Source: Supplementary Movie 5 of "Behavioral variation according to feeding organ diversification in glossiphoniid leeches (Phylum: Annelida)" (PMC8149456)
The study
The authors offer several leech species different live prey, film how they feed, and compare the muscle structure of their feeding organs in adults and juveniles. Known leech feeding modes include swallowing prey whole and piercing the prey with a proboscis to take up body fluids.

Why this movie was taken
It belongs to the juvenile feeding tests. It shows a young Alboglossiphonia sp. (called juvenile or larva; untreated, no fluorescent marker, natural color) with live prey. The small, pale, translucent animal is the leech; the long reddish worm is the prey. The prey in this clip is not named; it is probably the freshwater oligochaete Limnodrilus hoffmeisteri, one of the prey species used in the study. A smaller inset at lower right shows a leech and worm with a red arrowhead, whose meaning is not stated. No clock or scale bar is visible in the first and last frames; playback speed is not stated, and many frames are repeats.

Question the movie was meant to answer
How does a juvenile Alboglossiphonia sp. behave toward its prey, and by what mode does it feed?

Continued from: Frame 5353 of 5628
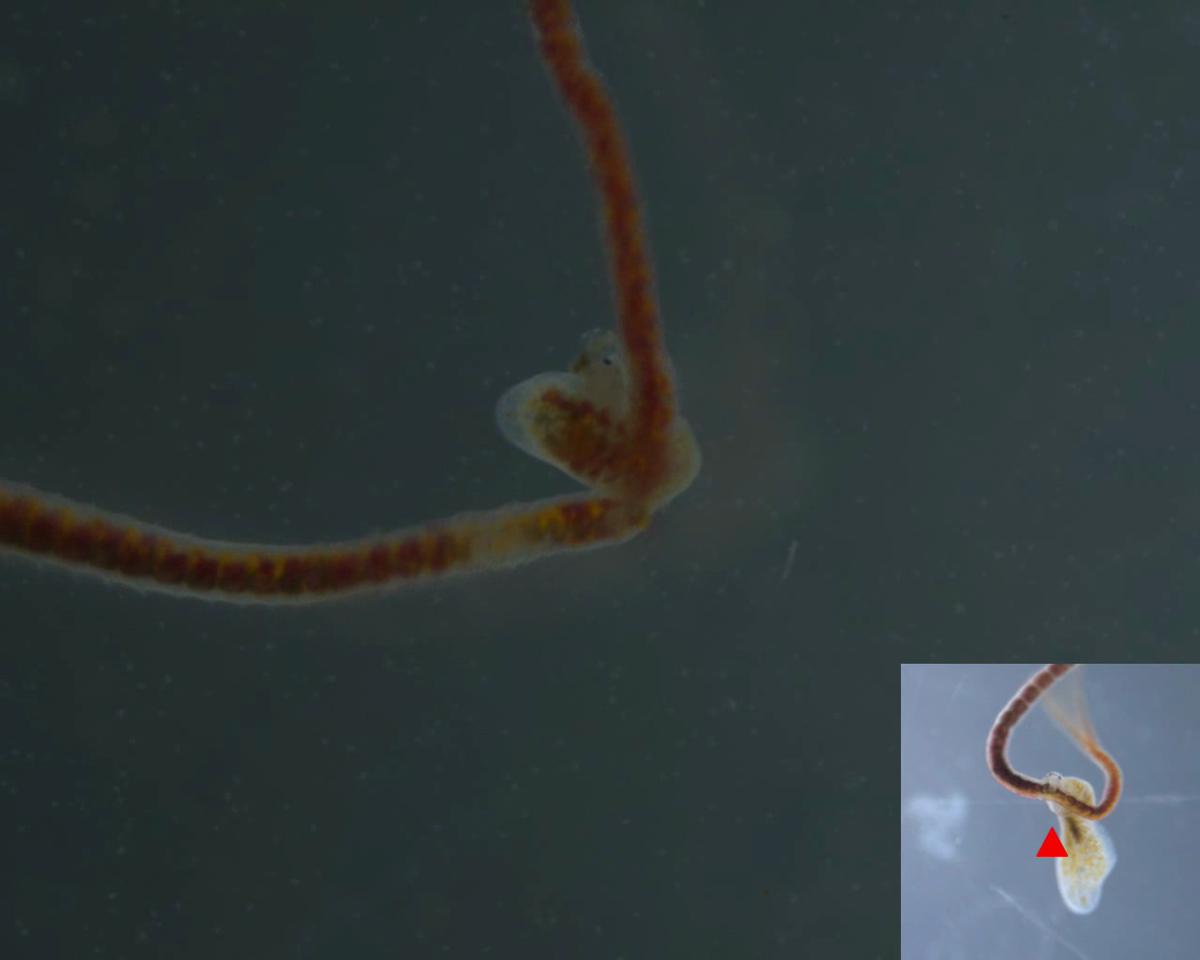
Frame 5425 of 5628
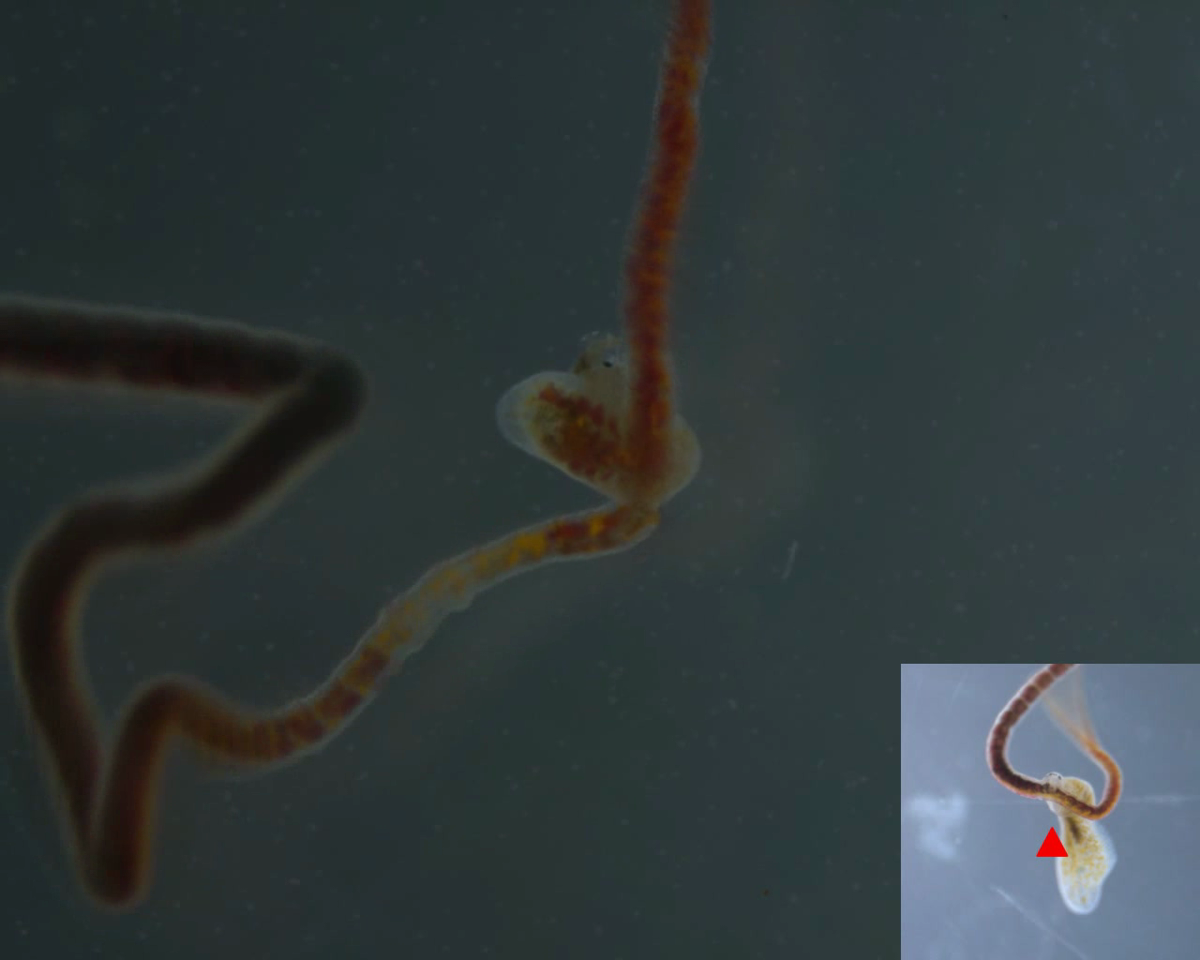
The leech keeps its anchored hold while a distant, previously unseen part of the worm swings back into view, folding into a sharp zigzag. The sweep is fast enough to blur at first, then slows as the bends settle. One-sided longitudinal muscle contraction at several levels probably makes these folds, so the far body remains strongly motile. This part also looks thick and dark, suggesting that any loss of contents is local, although its defocus probably exaggerates the darkness.

The pale segments first straighten, then curve while growing to well over their starting length, with a wrinkled wall around a yellowish core. Because they stay long without being pulled straight, tension from the distant body alone does not explain this; circular muscle squeezing or weak recoil could contribute. The adjoining dark contents spread into separate blocks rather than refill them.

Across the grip, the other length shifts gently. The crop shows no clear filling, and neither a proboscis nor swallowing is visible.

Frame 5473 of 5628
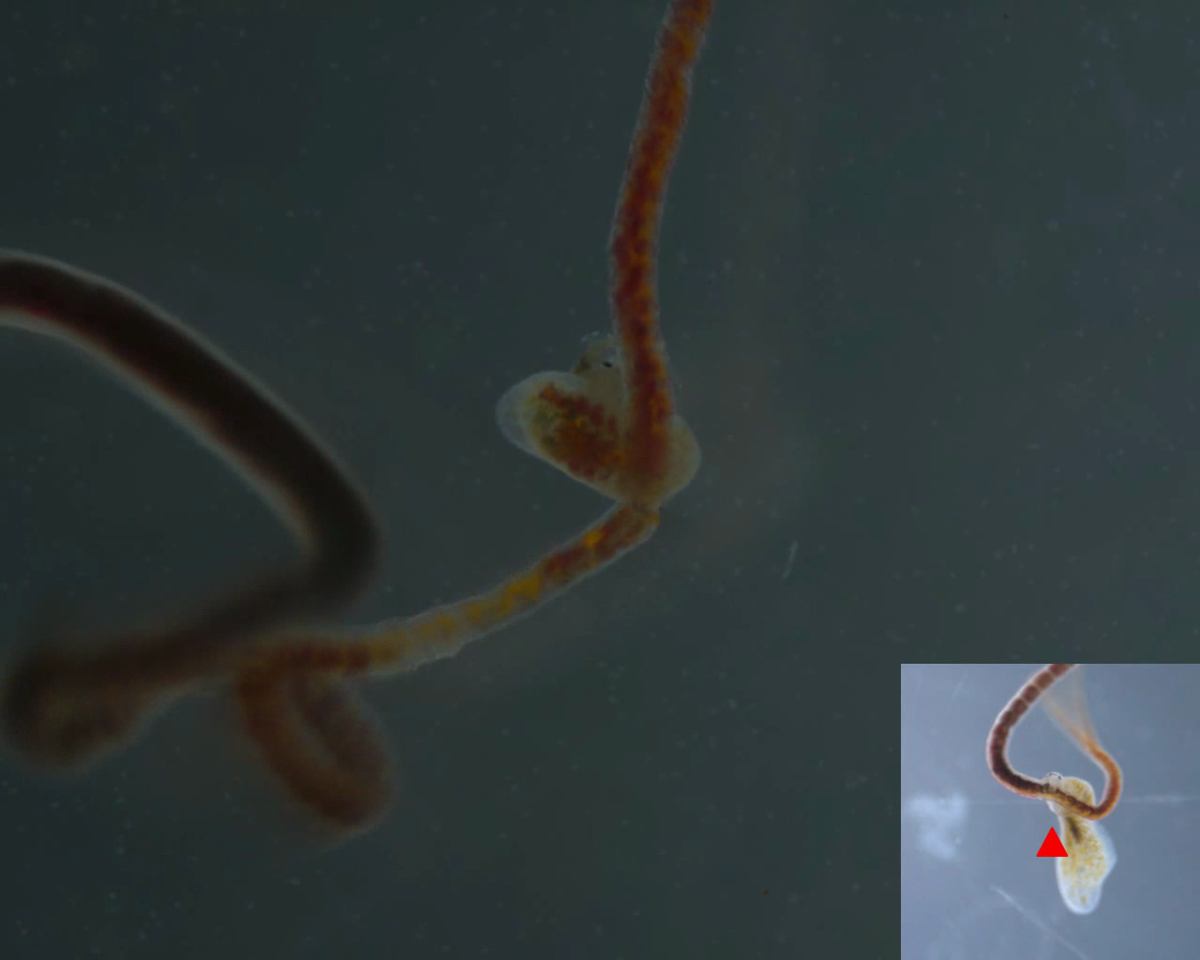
The leech keeps its anchored hold while the worm reorganises its distant folds into a loop. The fold nearest the pale stretch rises and closes into a narrow hairpin that leaves the focal plane, so the worm coils in depth. Over the same period the next bend swings toward it, and its sharp corner opens into a rounded curve. One-sided longitudinal contraction probably relaxes at one level as it builds at another, which requires working local motor control well away from the grip.

The dark-filled segments beside the pale stretch bunch into close blocks, then turn abruptly into the hairpin. The pale segments straighten instead, becoming slightly longer but not refilling, and their boundary does not approach the grip. Pull from the coiling neighbours probably removes their slack, though active lengthening is possible.

The length across the grip bows only gently. The leech's crop and speck-bearing knob do not visibly change, so this adds evidence of restraint, not of piercing or swallowing.

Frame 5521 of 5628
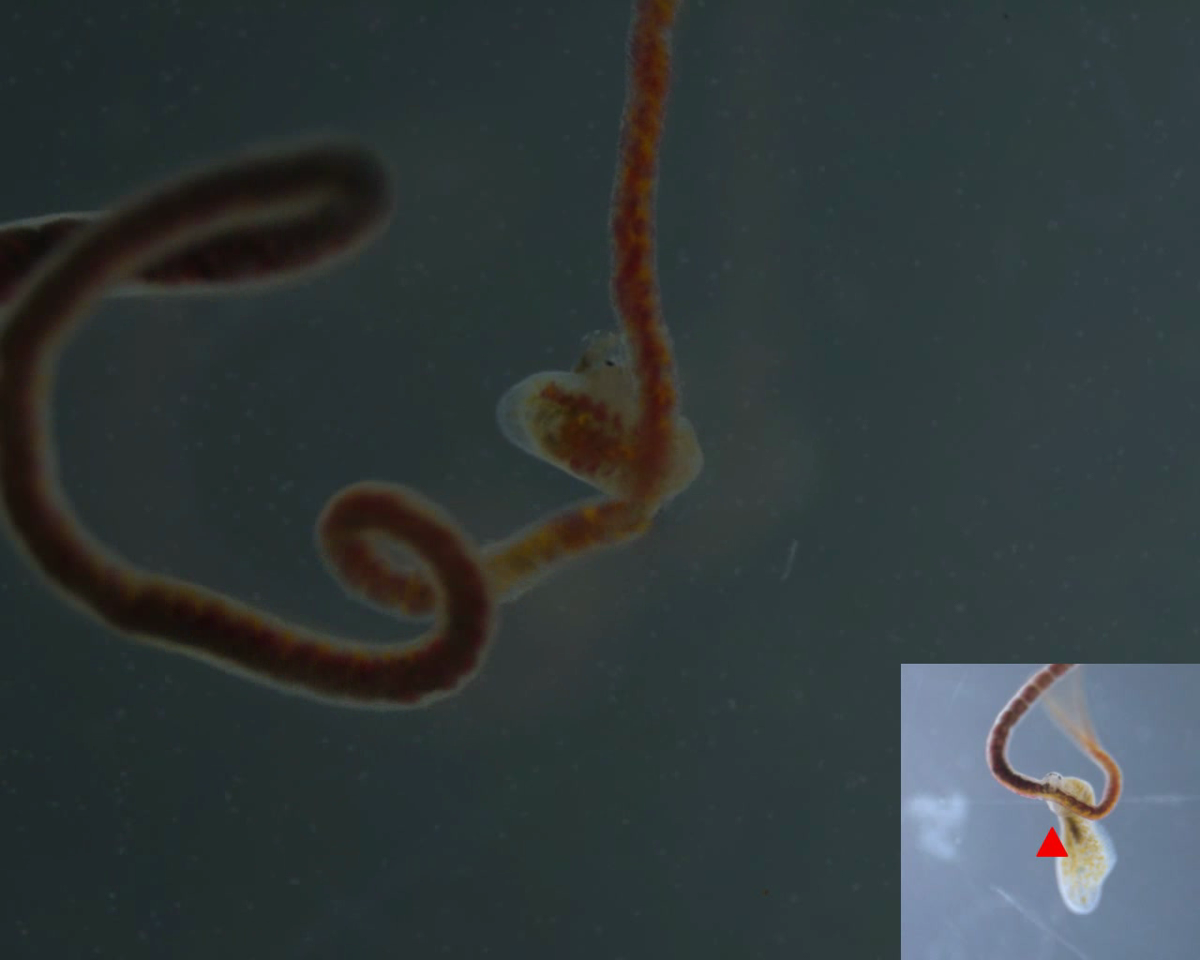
The worm throws its free length into a new coil while the leech's anchored hold stays put. The narrow hairpin beside the pale stretch first shifts, then flips to the opposite side as the distant fold sweeps away, fast enough to blur. Movement then slows, and the hook tightens into a round curl that crosses over the worm's own body. One-sided longitudinal contraction has probably switched sides here, although momentum from the distant sweep could have helped flip the fold.

Now better focused, the far body is still thicker than the gripped region, with dark contents in regular segments. Defocus therefore does not account for the contrast, which strengthens the case for a local loss or displacement of contents.

The pale stretch shortens and plumps up as the curl draws closer, but the curl hides its boundary. Recoil or contraction explains this better than swallowing, because the leech's crop and speck-bearing knob do not visibly change. No proboscis is seen.

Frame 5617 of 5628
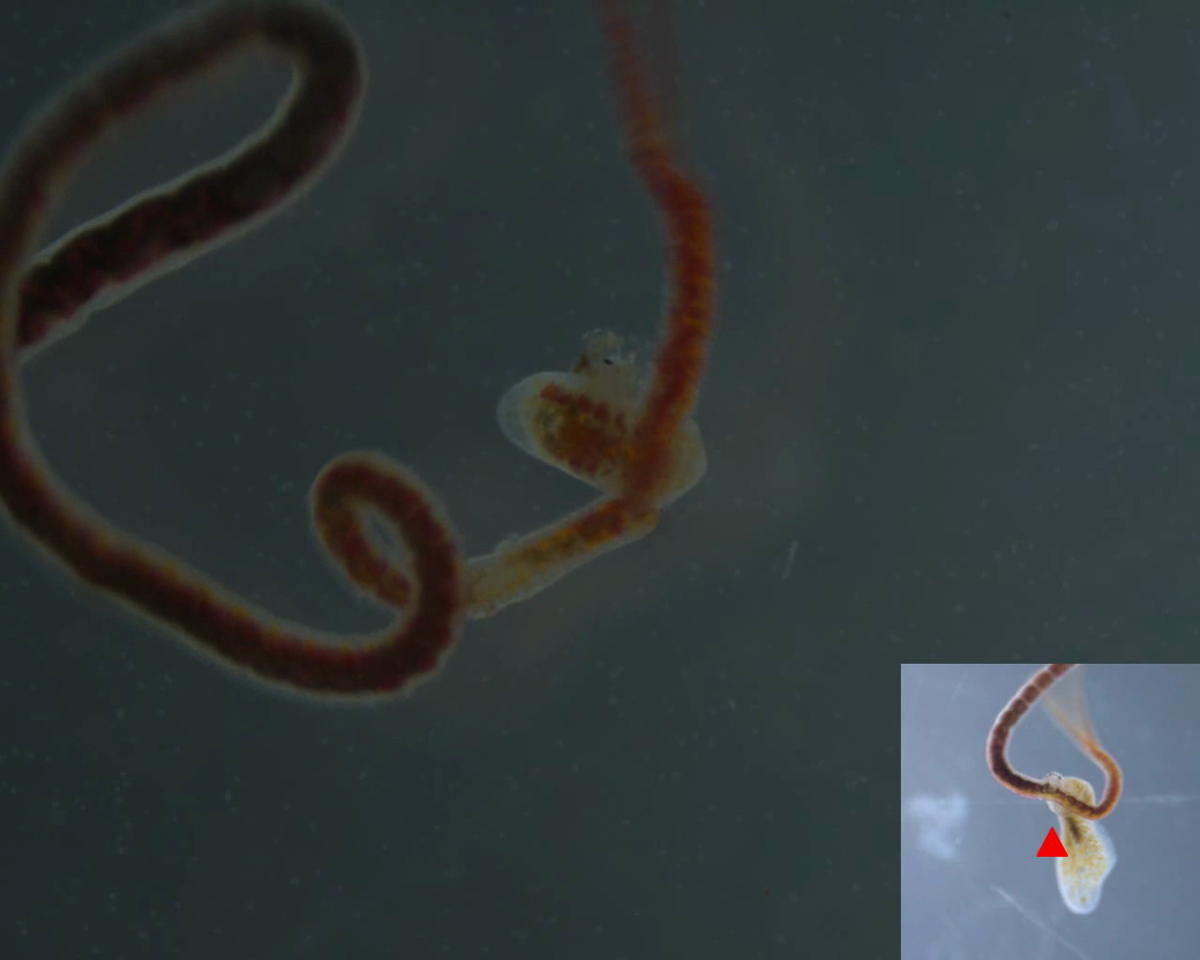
The worm uncoils its far body while keeping the curl near the leech, and the leech's hold does not shift. The distant hairpin opens gradually, then faster at the end, into a broad loop, probably as one-sided longitudinal contraction relaxes there. The thick far segments come into sharper focus, with a clear body wall around a continuous dark column, so these segments look well filled.

As the curl moves slightly away, the pale segments draw out again into a translucent tube around a yellowish core, reversing their recent plumping. That supports recoil or contraction rather than swallowing or refilling. Across the grip, the worm bows away, then kinks, and its outer part whips fast enough to blur, so muscle there still works near the clip's end.

The leech's crop and speck-bearing knob do not visibly change in this last stretch. The main view therefore shows sustained restraint of live, unparalysed prey and no swallowing. Fluid feeding fits the local loss or displacement of the worm's contents and the pigmented column that came and went in the leech's front gut earlier, and the crop ends more deeply pigmented than at the start. No proboscis or puncture is seen to confirm it, and folding could account for part of the crop's change.

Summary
A juvenile leech restrains a live worm many times its length by combining an anchored body end, probably held by a sucker, with a body curled against the prey. Its elastic body wall yields when the worm pulls and recoils when the pull eases (first by frame 709, then 1705–3049), so the hold lasts from frame 1 to frame 5617. The worm resists throughout. Longitudinal muscle probably shortens and bends it, and circular muscle squeezing its coelom probably lengthens it. Both sides of the grip stay active, from early whipping (by frame 709) to fast coiling of the far body (5425–5617).

A pale stretch of worm near the grip, already present at frame 1, lacks dark contents and never refills. It lengthens, wrinkles and shortens reversibly, and its boundary shows no net approach to the leech (3229–5353).

The leech's gut contents move. The crop's paired pouches are pigmented from the start. A pigmented column appears in the midline of the bent front part shortly before frame 709, is strong by about 960–1621 while the rear of the crop loses pigment, fades around 1950–2050 as the rear regains it, returns weakly near 2700–2800, then is scarcely seen. By the end the crop near the broad end is more deeply pigmented than early on, although the leech is also more folded.

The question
The movie answers this partly. The behaviour is clear: the juvenile holds a large, struggling worm without subduing it (frames 1, 1705, 3049, 5353 and 5617); the seizure itself came before the clip. The authors title this clip fluid-sucking ingestion by the larva.

Swallowing is not seen: no prey enters the leech and the pale boundary repeatedly returns to about the same distance from the grip. The contrast with the paper's companion clip of Alboglossiphonia labelled macrophagous is sharp, because there a thin worm-like prey is seized by one end and soon disappears into the leech. Fluid feeding through a proboscis therefore fits best, and the pale stretch, front-gut column and darkening crop are compatible with it. No proboscis, puncture or flow from worm to leech is visible, and the mouth cannot be located. The inset shows a leech curled round a worm, its arrowhead beside a dark midline streak just behind the grip; this resembles the column in the main view, but its meaning is not stated.

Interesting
The front-gut column and the rear of the crop change in opposite directions twice (about 1000–1400 and 1950–2050). Contents probably slosh forward and back as the body lengthens and folds, but the column first grew while the rear was not yet losing pigment, which hints at uptake. Confidence in movement is good, in uptake low. Fasted juveniles given prey with fluorescently labelled blood or coelomic fluid could reveal transfer into the crop.

The pale stretch stays local while far segments remain dark and thick (1705, 5617). It could mark an earlier feeding site where septa limit replacement of gut or coelomic contents, or an old injury or regenerating tissue. The local difference is clear, its cause uncertain. Filming before attack, then sectioning these segments for a puncture and lost contents, would test this.

The prey is not visibly paralysed, and both sides of the grip move, sometimes independently. The leech may rely on mechanical restraint rather than fast-acting saliva. I am confident about movement, less so about saliva. Recording nerve conduction across the grip and applying salivary extract to worms would test it.

If the juvenile takes fluid where other members of its genus take whole prey, feeding mode may change with growth, perhaps because a small mouth and pharynx cannot admit large worms. Offering juveniles very small prey would test whether size or feeding-organ structure sets the mode.

